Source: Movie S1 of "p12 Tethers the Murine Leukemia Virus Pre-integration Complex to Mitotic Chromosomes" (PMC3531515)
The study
The authors built a live-cell imaging system to follow the MLV pre-integration complex (PIC), which carries the reverse-transcribed viral DNA, and to ask what the viral protein p12 does in it. PICs are labelled by infecting cells with chimeric virions that contain both normal Gag and Gag with GFP fused to p12.

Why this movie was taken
It is part of the basic description of labelled PICs in interphase cells. The cell is a human osteosarcoma U2OS cell expressing the murine MLV receptor and RFP-lamin A (U/R/RFP-laminA), arrested before S phase by serum starvation and aphidicolin, and filmed 18 h after infection with wt GFP virions. Green: GFP-p12 puncta. Red: RFP-lamin A, marking the nuclear envelope. Arrowheads were added by the authors to point out selected PICs; the rectangle surrounds extracellular virions attached to the glass. Single panel, spinning disk confocal, 100x lens, 1 frame per second, printed clock 00:00 to 01:08 (min:s). Scale bar 10 µm. Both signals fade through photobleaching.

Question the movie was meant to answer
How do labelled PICs behave over time in an interphase cell, and where are they relative to the nuclear envelope?

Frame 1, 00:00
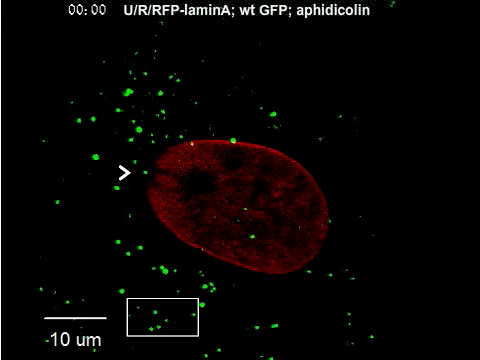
This U2OS cell holds MLV particles part-way through infection, between entry and integration. After the viral and cell membranes fuse, the core reverse-transcribes its RNA into DNA within a pre-integration complex (PIC), which must reach the chromatin. Earlier work shows that MLV, unlike HIV-1, infects non-dividing cells poorly and needs mitosis, presumably because its large PIC cannot pass nuclear pores. p12 stays with the PIC and is needed early in infection, so GFP-p12 can report its position. Here, arrest before S phase keeps the nuclear envelope closed, and the movie asks how PICs move and where they stop.

RFP-lamin A outlines an intact interphase nucleus with a smooth rim, interrupted only by a lamin-poor notch facing the arrowed PIC, and a nucleoplasmic pool that leaves out dark areas, probably nucleoli or folds of the envelope. Dozens of GFP-p12 puncta lie outside it, more crowded on one side of the nucleus, perhaps around the microtubule-organizing centre, which is unlabelled. Several touch the lamina, and the arrowed PIC sits about 1.5 µm outside it. A few overlap the nuclear interior, but one optical slice cannot separate entry from particles above or below the nucleus. Brighter puncta may be clusters or virions trapped in endosomes, since GFP alone does not prove a functional PIC. The boxed, glass-bound virions provide an immobile reference for judging intracellular movement.

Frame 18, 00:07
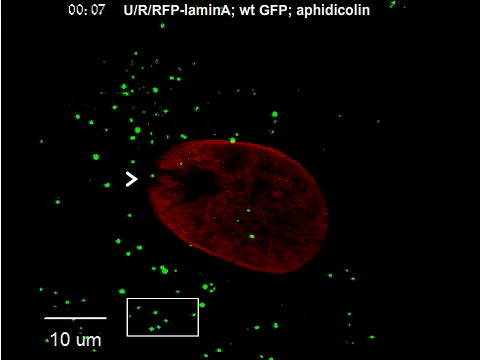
GFP-p12 particles are moving through the cytoplasm in both directions without visibly breaching the nuclear envelope. The arrowed PIC advances about 1.2 µm in 7 s, coming within roughly 0.7 µm of the nuclear outline and slowing as it nears, while a nearby particle travels about 1.6 µm outward. Another glides roughly 2 µm along the outline of the lamina. These gradual, persistent drifts, at about 0.2–0.3 µm/s, could be transport by motors such as dynein and kinesin, probably on microtubules, although neither is labelled. Other particles barely move, including the bright one at the lamina, which may be tethered or trapped. The boxed virions hold still, so the stage is not drifting.

One punctum appears over the nucleus at 00:05, but it could have moved into focus above or below it. Near the arrowed PIC, the lamin-poor notch deepens into a cleft that joins the large dark area, so that area may be partly an infolding of the envelope rather than just a nucleolus.

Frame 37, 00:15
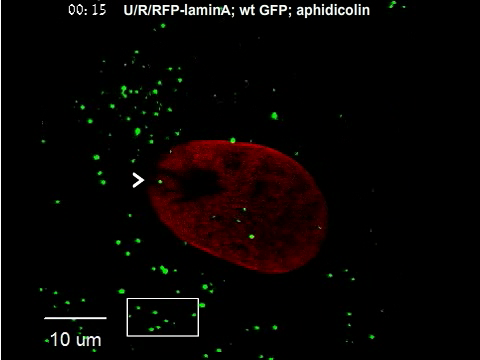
The arrowed PIC makes one quick step inward and then stops, ending beside the mouth of the lamin-poor cleft. It creeps only about 0.3 µm until 00:09, jumps roughly 0.9 µm within the next second, then holds still through 00:15. Such step-and-pause motion suits a motor, dynein or kinesin, whose progress ends at an obstacle or when it lets go of its track, although one short step could also be a brief release from a tether.

The PIC now lies just within the nuclear outline, but that does not show entry. If the cleft is an infolding of the envelope, the PIC could sit at its lip and still be in cytoplasm, or it could lie just above or below the lamina. RFP-lamin A shows no new gap opening as it arrives. The punctum that had appeared over the nucleus drops out of view at 00:08–00:10, and probably the same one reappears nearer the rim and reaches it by about 00:15. It ends up outward, not deeper, which fits a particle on the nuclear surface better than an imported one.

Several cytoplasmic particles shift by 1–2 µm, while the bright one at the lamina and the brightest one over the nucleus stay put. The boxed virions also hold still, so these differences reflect the particles' own mobility.

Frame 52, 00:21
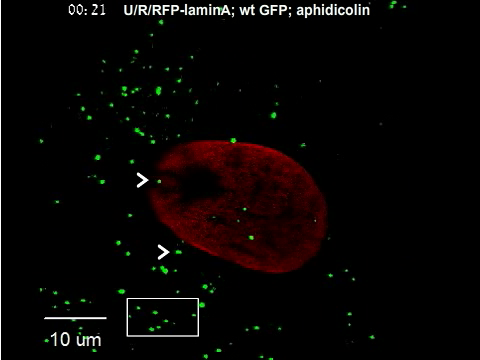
A second arrowed PIC makes a long, fast run toward the nucleus, the strongest evidence so far for motor-driven transport. It barely moves at 00:15–00:16, then covers roughly 1.2 µm every second without reversing, about 6.7 µm in all. Its gently curved path brings it from nearly 5 µm to about 2 µm from the lamina, approaching obliquely. Diffusion would not keep one direction like this, whereas cargo on a microtubule could. Which cargo is uncertain. In later work with these GFP virions soon after infection, runs along microtubules belonged to virions still enclosed in endosomes, while cores without viral membrane moved little and without direction (PMC4650138). Those endosomes reached 0.2–2 µm/s, which includes this speed, so an enclosed virion is at least as likely as a free PIC.

The motor is unclear. The run also leads slightly away from the crowded region, so if the organizing centre lies there, kinesin fits as well as dynein.

The first PIC stays beside the mouth of the lamin-poor cleft throughout, and the lamin pattern around it changes little. Its rest could be a pause, a tether or a physical barrier, while fast transport continues elsewhere in the same cytoplasm.

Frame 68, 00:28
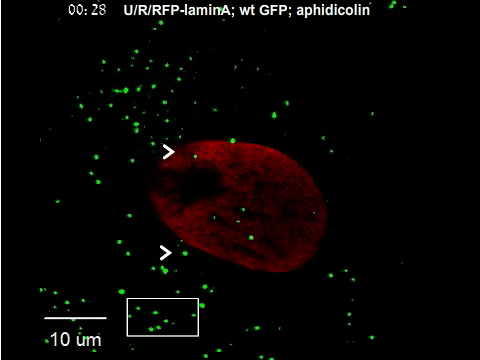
The first arrowed PIC was only paused: it leaves the side of the cleft and makes one long, curving run, most likely along the outside of the nucleus. It stays put until 00:23, covers about 3.3 µm to the edge of the dark area by 00:25, bends, slowing only to about 1.2 µm/s around 00:26, and continues another 3 µm across a lamin-rich region by 00:28. Nearly 8 µm at about 1.5 µm/s, with no stop at the bend, suggests a microtubule motor, and interphase nuclei lack microtubules. The PIC, or an endosome carrying it, is therefore probably in cytoplasm above or below the envelope, or in a shallow groove. Its dimming at 00:25 fits a change in height or rapid motion. Having left so readily, it was probably not firmly tethered beside the cleft.

The second PIC ends its long run, advancing about 1 µm by 00:22, then halting roughly 1.5 µm short of the lamina. Particles over the central nucleus, the one at the rim and the boxed virions barely move. The lamin outline shows no rupture.

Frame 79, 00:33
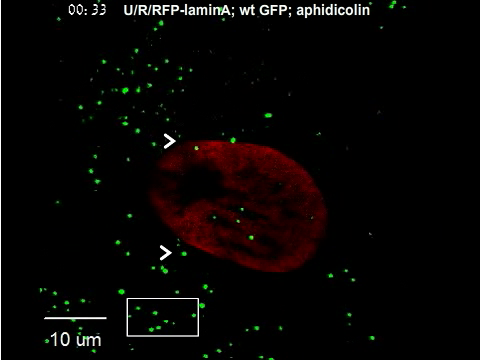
The first arrowed PIC drops from a fast run to a slow creep, and it heads back toward the nuclear rim instead of deeper into the nucleus. It covers only about 1.5 µm in 5 s (roughly 0.3 µm/s, a fifth of its earlier speed) and ends about 1 µm inside the lamina outline. Such a slow, fairly straight drift could come from a motor working under load, from frequent brief detachment, or from motion of whatever the PIC is attached to. It remains in focus and RFP-lamin A shows no gap there, so it is probably still sliding over the nuclear surface, though one slice cannot prove it.

The slice itself seems to be sinking toward the glass. Since the start, two faint particles over the central nucleus have brightened several-fold and the boxed virions have also brightened, despite bleaching, while the lamin-poor area has about doubled and dark furrows have appeared in the lamin. The widening dark area is thus probably a hollow on the underside of the nucleus rather than a change in the nucleus.

In the cytoplasm beyond the rim, a small particle comes within about 1.5 µm of a brighter one by 00:30, but one like it is farther away again at 00:31. The bright one elongates at 00:33 as it shifts about 0.7 µm, so this is an approach, not a demonstrated merger. The second PIC stays parked short of the lamina.

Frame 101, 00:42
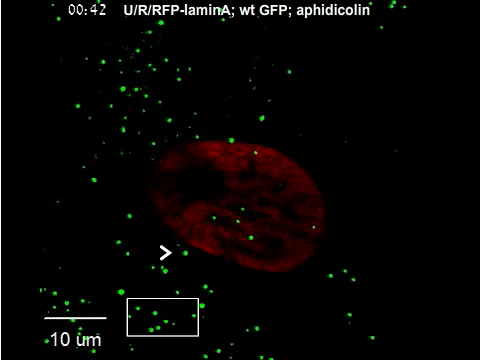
The first arrowed PIC slides back over the nuclear edge into the surrounding cytoplasm, which supports the reading that it never entered the nucleus. It crosses the lamina outline at about 00:35, covering roughly 1.8 µm by 00:37 (near 0.5 µm/s), then stalls less than 1 µm outside the rim and dims somewhat by 00:42. RFP-lamin A shows no gap at the crossing point. Passage through pores both ways within a minute would be surprising for so large a complex, so travel above or below the envelope is simpler.

Another particle does the reverse: it appears at the rim at 00:35 and settles about 1.5 µm inside the outline by 00:40. It too could be on the nuclear surface, so position inside the outline alone is not proof of import.

The brighter cytoplasmic particle beyond the rim moves about 1.2 µm as a single spot. Two of the particles over the central nucleus keep brightening without moving, as glass-bound virions would while the slice sinks toward the glass, so they may lie beneath the nucleus. The second PIC remains parked.

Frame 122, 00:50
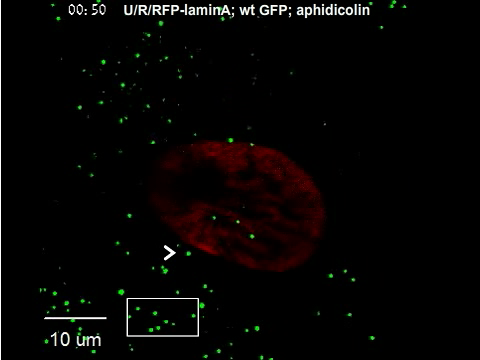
A particle that had seemed to settle inside the nuclear outline drifts back to the lamina, again favouring travel over the nuclear surface rather than import. It stays about 1.5 µm inside the outline until roughly 00:45, then moves outward at about 0.3 µm/s and overlaps the rim by 00:50. A slow motor or movement of the surface it is attached to could explain this, and RFP-lamin A shows no gap at that site.

Two other particles over the nucleus fade, one near the far edge by 00:46 and a central one by about 00:49. A change in depth fits, but bleaching may contribute, so neither loss shows where the particle went. Three others hold their places, two of them as exactly as the boxed virions, so these two may be virions on the glass below the nucleus rather than particles held inside it.

The first PIC, no longer arrowed, stays parked less than 1 µm outside the rim, so its return to the cytoplasm was not a brief overshoot. The arrowed second PIC shifts only about 0.5 µm in 8 s and also stays outside the lamina. A bright cytoplasmic spot disappears by 00:43, too abruptly for bleaching, so it probably moved out of the slice.

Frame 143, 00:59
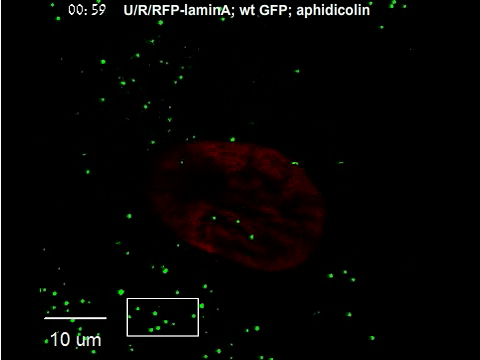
The arrowed second PIC ends its stall by starting a new run beside the lamina, so parking at the envelope was again temporary. It speeds up from about 0.3 to 0.8 and then 1.4 µm/s between 00:49 and 00:52, covering about 2.2 µm in the last two seconds. It stays roughly 1 µm outside the lamina and runs nearly parallel to it while it shrinks to a faint streak, and it is gone by 00:53. Fading this fast during a run points to a path that also climbs or dips out of the slice, as a motor on a track skirting the nucleus might take. The faint neighbour beside the rim is a separate particle. The first PIC stays parked just outside the rim.

A different particle may be passing over the nuclear edge: a faint spot just outside the outline at 00:52–00:53 is followed by a brighter one about 1 µm inside at 00:54, which drifts 2 µm further inward by 00:59, dimming as it goes. RFP-lamin A has faded too much at this end to show the rim clearly, so neither identity nor entry is established. Another appears at the far rim at 00:57 and is elongated by 00:59, perhaps because it is moving.

The three particles over the central nucleus and the bright rim particle barely shift. RFP-lamin A fades without any visible rupture where it can still be followed.

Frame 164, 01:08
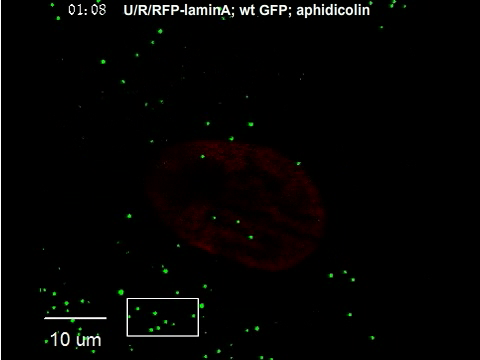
The particle that moved inside the nuclear outline now travels roughly parallel to the nearby lamina, then stops, as if on a track along the envelope rather than one into the nucleus. It covers about 3.5 µm by 01:06, near 0.5 µm/s, brightening on the way, then stays put 2–3 µm inside the rim. RFP-lamin A shows no gap there, though it is now faint.

The first PIC, parked just outside the rim since 00:37, grows faint and is lost by 01:01, through bleaching, a change of depth or departure. The particle at the far rim shifts back and forth by 1–2 µm, fades out around 01:06, and by 01:08 one is back at nearly the same place. If it is the same particle, disappearance here means a brief change of depth, not departure. Another, long faint, brightens almost in place about 3 µm outside the lamina.

Two of the three particles over the central nucleus move no more than the boxed virions and brightened earlier as those did, so they are probably virions stuck to the glass beneath the cell. The third jitters slightly more, and its depth is unknown. Over this minute, particles approach, skirt and pause at the envelope, but none demonstrably crosses it, consistent with MLV needing mitosis.

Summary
After entry, MLV reverse-transcribes its genome within a PIC that must reach chromatin, and earlier work shows that this needs mitosis. In this arrested cell, GFP-p12 particles moved through the cytoplasm, most likely on microtubule motors, while the RFP-lamin A envelope stayed closed. The first arrowed PIC came within 1 µm of the nuclear edge by 00:07 and stopped beside a lamin-poor cleft by 00:10. It left in one curving run near 1.5 µm/s (00:23–00:28), crept back toward the rim by 00:33, crossed the outline outward at about 00:35, and then stayed parked just outside until about 01:00, so it was probably passing over or under the nucleus. The second ran about 6.7 µm toward the nucleus (00:15–00:21), parked about 1.5 µm short of the lamina, then ran alongside it from 00:50 and left the slice by 00:53. Other particles slid along the envelope, while the one at the rim and three over the central nucleus barely moved, as did the boxed glass-bound virions. No lamin gap opened where particles met the envelope.

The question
In this interphase cell, labelled particles alternate directed runs, slow drifts and pauses. They go toward, along and away from the nucleus, and most stay outside the lamina. The movie answers the question partly. Movement is clear: the second PIC's run (00:15–00:21) and the first PIC's run (00:23–00:28) are directed, against fixed boxed virions. Exclusion is supported by the second PIC stalled outside the lamina from 00:22 to 00:50, and by the first PIC's return at 00:35. It is not proven, because one slice cannot place particles inside the outline in depth and a minute is short. Nor does GFP prove a functional PIC: in later work, early after infection, directed runs belonged to virions still in endosomes, while membrane-free cores moved little (PMC4650138).

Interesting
1. Particles travel over or beside the nuclear outline (00:23–00:35, 00:50–00:52, 00:59–01:06), so microtubules pressed against the envelope may carry PICs, or endosomes holding virions, around the nucleus. I am fairly confident of the travel, but not of the track or the cargo. Fast z-stacks with labelled tubulin and a viral-membrane dye, with and without nocodazole, would test this.

2. The lamin-poor area where the first PIC paused more than doubles by about 00:44, while dark furrows appear in the lamin and the nuclear outline shrinks. A slice sinking through a hollow, furrowed underside of the nucleus explains all three better than a growing infolding or a nucleolus. Confidence is moderate. Membrane and nucleolar markers in 3D would decide.

3. The crowded cytoplasmic group loses most of its signal by 01:08, whereas the boxed virions and two particles over the nucleus brighten until about 00:40 despite bleaching. Focus sinking toward the glass explains both, and suggests that those two are virions beneath the cell, not imported PICs. Some dispersal of the group is still possible. Tracking the whole cell volume, with the organizing centre labelled, would separate these.

